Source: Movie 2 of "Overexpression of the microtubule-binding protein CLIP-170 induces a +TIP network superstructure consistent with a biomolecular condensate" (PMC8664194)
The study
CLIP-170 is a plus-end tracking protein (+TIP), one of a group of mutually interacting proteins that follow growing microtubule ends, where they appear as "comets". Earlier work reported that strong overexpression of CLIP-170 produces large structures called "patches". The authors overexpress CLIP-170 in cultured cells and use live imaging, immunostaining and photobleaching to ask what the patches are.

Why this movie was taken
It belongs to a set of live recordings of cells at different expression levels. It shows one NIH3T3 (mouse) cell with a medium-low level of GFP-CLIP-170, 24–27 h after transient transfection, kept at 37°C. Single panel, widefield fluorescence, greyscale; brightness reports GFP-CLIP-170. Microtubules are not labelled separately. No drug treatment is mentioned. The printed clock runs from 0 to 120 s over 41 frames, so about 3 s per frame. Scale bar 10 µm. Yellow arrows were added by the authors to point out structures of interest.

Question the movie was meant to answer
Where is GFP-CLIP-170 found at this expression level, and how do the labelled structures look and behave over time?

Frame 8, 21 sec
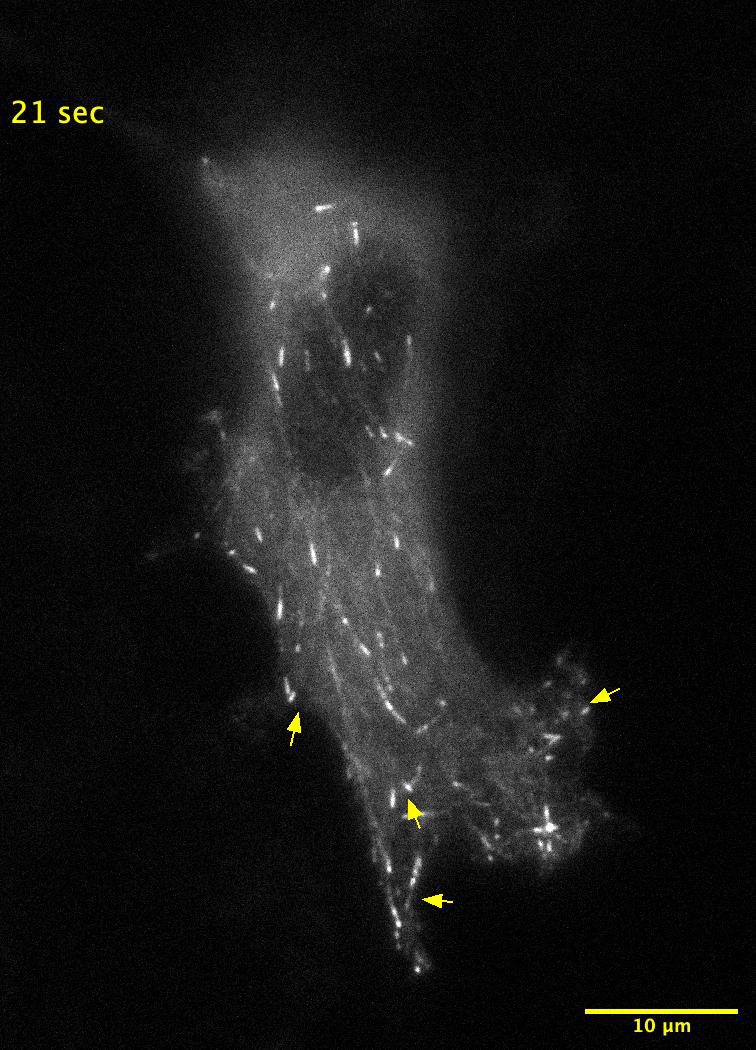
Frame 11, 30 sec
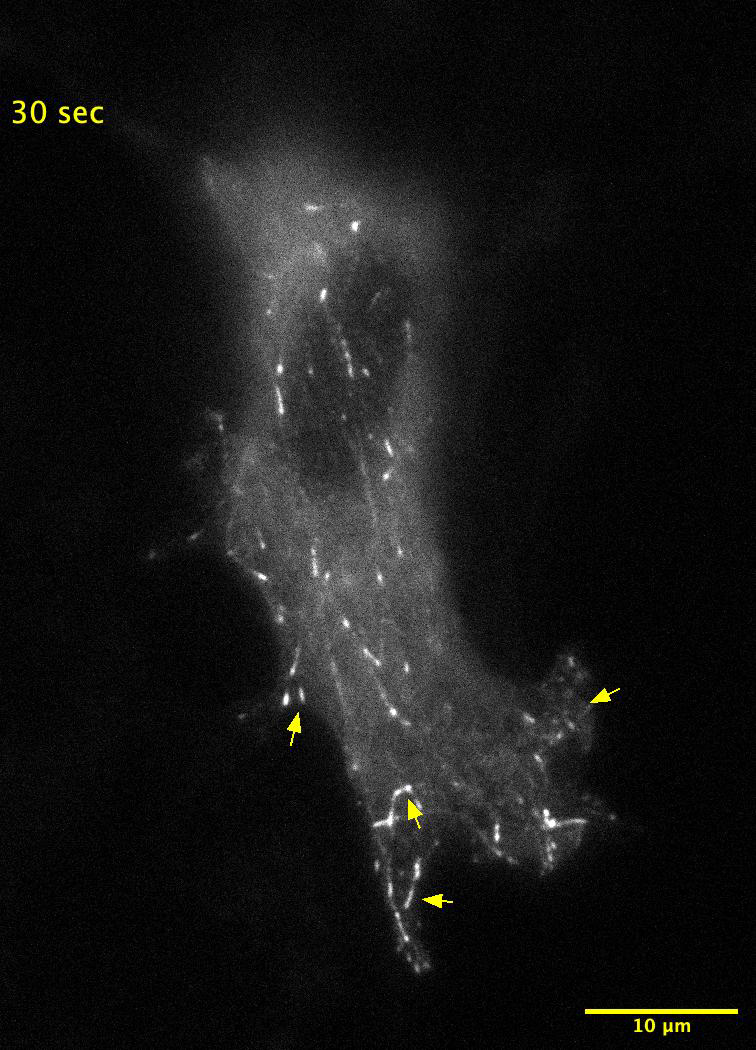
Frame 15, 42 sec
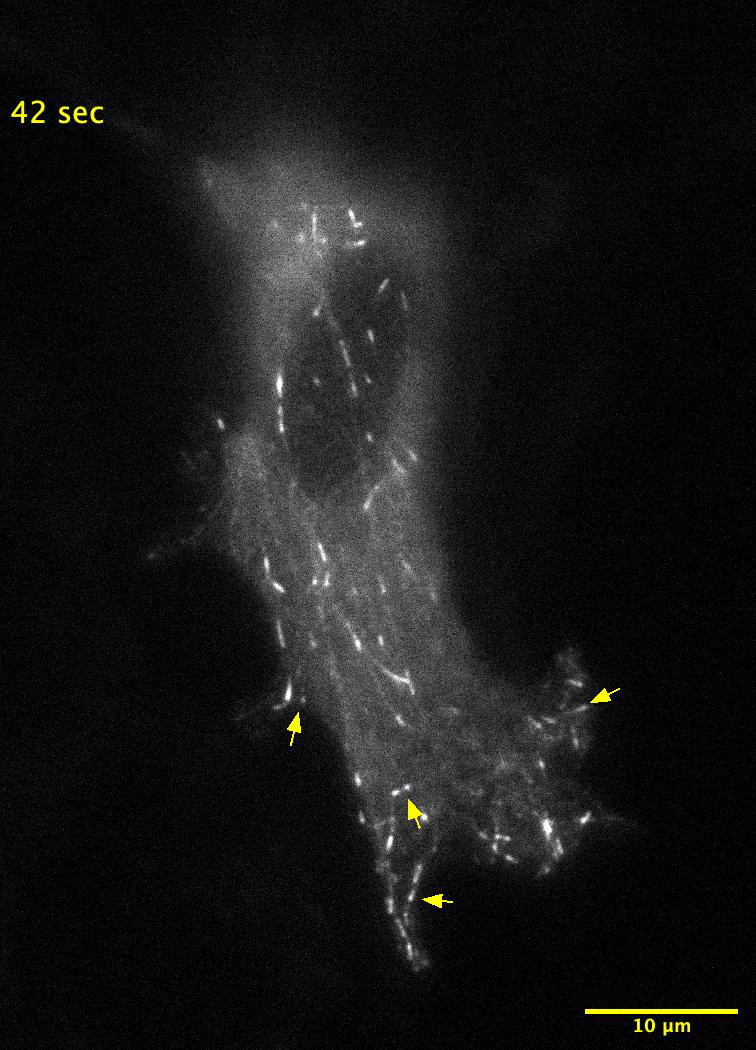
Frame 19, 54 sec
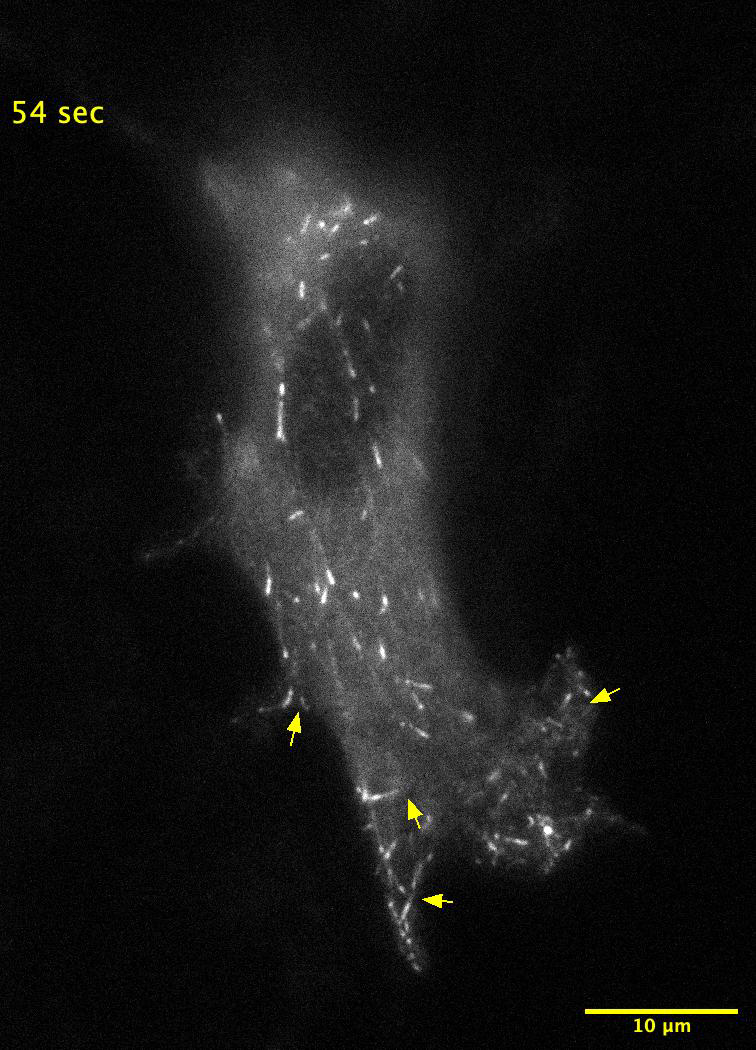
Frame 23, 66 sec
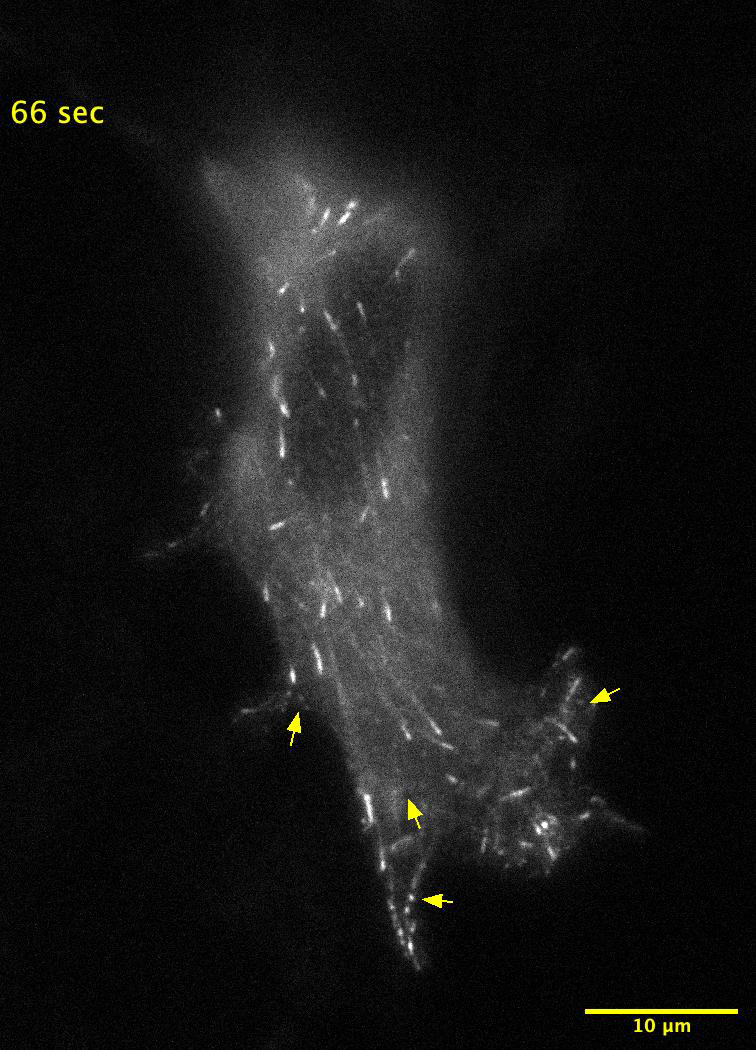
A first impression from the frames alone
New tip growth appears to start from a labelled bend after the rest of the arch loses CLIP-170. Seen: a sharp, fully labelled arch appears between 21 and 24 s. By 36-39 s most of its signal is gone, but a compact spot stays at the bend. At 42 s this becomes two spots, and by 48-54 s a labelled stretch has left the bend toward the margin while the bend itself goes dark. Established: other work links bent or mechanically stressed lattice to tubulin repair and microtubule rescue, and CLIP-170 to rescue. Inference: the bend may have held a repaired or GTP-like stretch that retained CLIP-170 and then served as the rescue point. Two unrelated ends meeting, or an end coming into focus, could look the same, because tubulin is not labelled.

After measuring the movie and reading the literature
Glowing arch is probably overlapping microtubule ends
In this one event, new growth did not start from the bend of a glowing arch but from a second spot about 0.6 micrometres away, and the arch is probably several growing microtubule ends that happened to meet.

This is one event in one cell, without a tubulin channel. Whether the arch is crossing or bending microtubules, and whether an end paused or shrank, cannot be settled from the file.

The appearance is largely as described. A GFP-CLIP-170 arch is complete at 24-30 s, its limbs fade by 33-39 s, a spot stays at the bend until about 45 s, and a comet reaches the left margin by 54 s. The bend stays bright for 9 frames, against 2-4 frames at seven points on ordinary comet paths, though it is clipped at display maximum for much of that time.

The key step, new growth leaving the bend, is not supported. From 27 s a second peak is resolved 0.6-0.7 um to the left. It stays near there through 39 s and then becomes the departing comet, while the bend peak stays within 0.08 um of its place. The bend site also held a faint spot before the arch formed. In this single event the comet starts beside the bend.

The likeliest reading is several ends overlapping. A comet descending on the left and another arriving from the upper right are seen before the arch, and the left one continues afterwards. A faint upper-left streak lines up with the right leg, while reading the arch as one filament needs a turn of about 76 degrees. A second crossing stayed bright for five frames and launched no visible comet.

Several measurements cut the other way. Row profiles show a single upper-left streak at 12 s and two peaks only at 15-18 s, so the proposed third comet may be the left filament moving sideways. The upper limb first fills outward from the bend. The outer front also steps back by 0.2-0.3 um before regrowth, although its centre moves only about 0.1 um and another trail overlaps it. A short shrink-and-rescue at the outer spot is therefore possible, and I have lowered the lead account to about 65%.

What holds CLIP-170 at the bend is untested. The authors' arrow points there, and their legend speaks of apparent micro-condensates that are hard to tell from comets. Text passages and Figs 2, 3 and 10 show no such event; the S5 PDF was unavailable. Three other movies gave no convincing repeat, but they are denser, noisier or show patches, so this is weak.

Rescue at repaired lattice is established elsewhere; this movie does not show it. Tubulin and EB imaging below 1 s would decide.

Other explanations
1. Brief shrinkage and rescue at the outer spot (about 17%). FOR: front about 1.0 to 0.8 um, f10 to f14, then regrowth. AGAINST: centre moves only about 0.1 um and A's decaying trail overlaps the front.
2. Rescue at a repaired, GTP-like stretch at the bend, the reader's version (about 5%). FOR: bend spot lasts about 27 s; first limb signal extends from the bend. AGAINST: the regrowing tip starts about 0.6 um away; spot predates the arch. No lattice repair marker exists here.
3. A CLIP-170 micro-condensate at the bend as the full account (about 13%); for the persistent spot alone it is compatible with the lead account. FOR: the authors' arrow points here and the legend speaks of apparent micro-condensates. AGAINST: same legend says comets and condensates are hard to distinguish; no FRAP at this spot.
4. Focus change or splice: upper-left streaks are blurred in f4-f7, which may make the arch look sudden; whole-frame statistics show no jump in f9-f20. A contributor, not a full account.

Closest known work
Nearest opened: PMC8664194 (source, passages): same movie and arrowed spot, called an apparent micro-condensate. Left over beyond it: only the timing, two resolved spots and one departing comet.
PMC7280784 (opened, passages): CLASP repairs damaged lattice and promotes rescue in vitro, with labelled tubulin and known damage; neither exists here.
PMC10022682 (review, opened, passages): states that GTP-tubulin islands at repair sites can serve as rescue sites, citing Dimitrov 2008, Aumeier 2016 and de Forges 2016 (originals not opened). Same idea as the reader's inference; shrinkage to the bend is not seen here.
PMC3260198 (not opened; abstract): GTP-analogue islands promote rescue in vitro.
PMC9859754 (not opened; abstract): liquid-like networks at microtubule ends, relevant to rival 3.

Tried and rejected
First pause-then-go detector gave no output; the rewritten one gave 23, 6 and 19 hits in Movies 2, 4 and 1, not validated. Ten of 23 in the main movie were viewed: 2 looked like pauses on straight paths; most others were crossings, mislinks or crowded ends. D-streak contrast: above flanks in f3-f5, ambiguous in f6-f8; row profiles did not establish a third filament. Searches did not return de Forges 2016, JNK/CLIP-170 rescue, or end pausing at crossings.

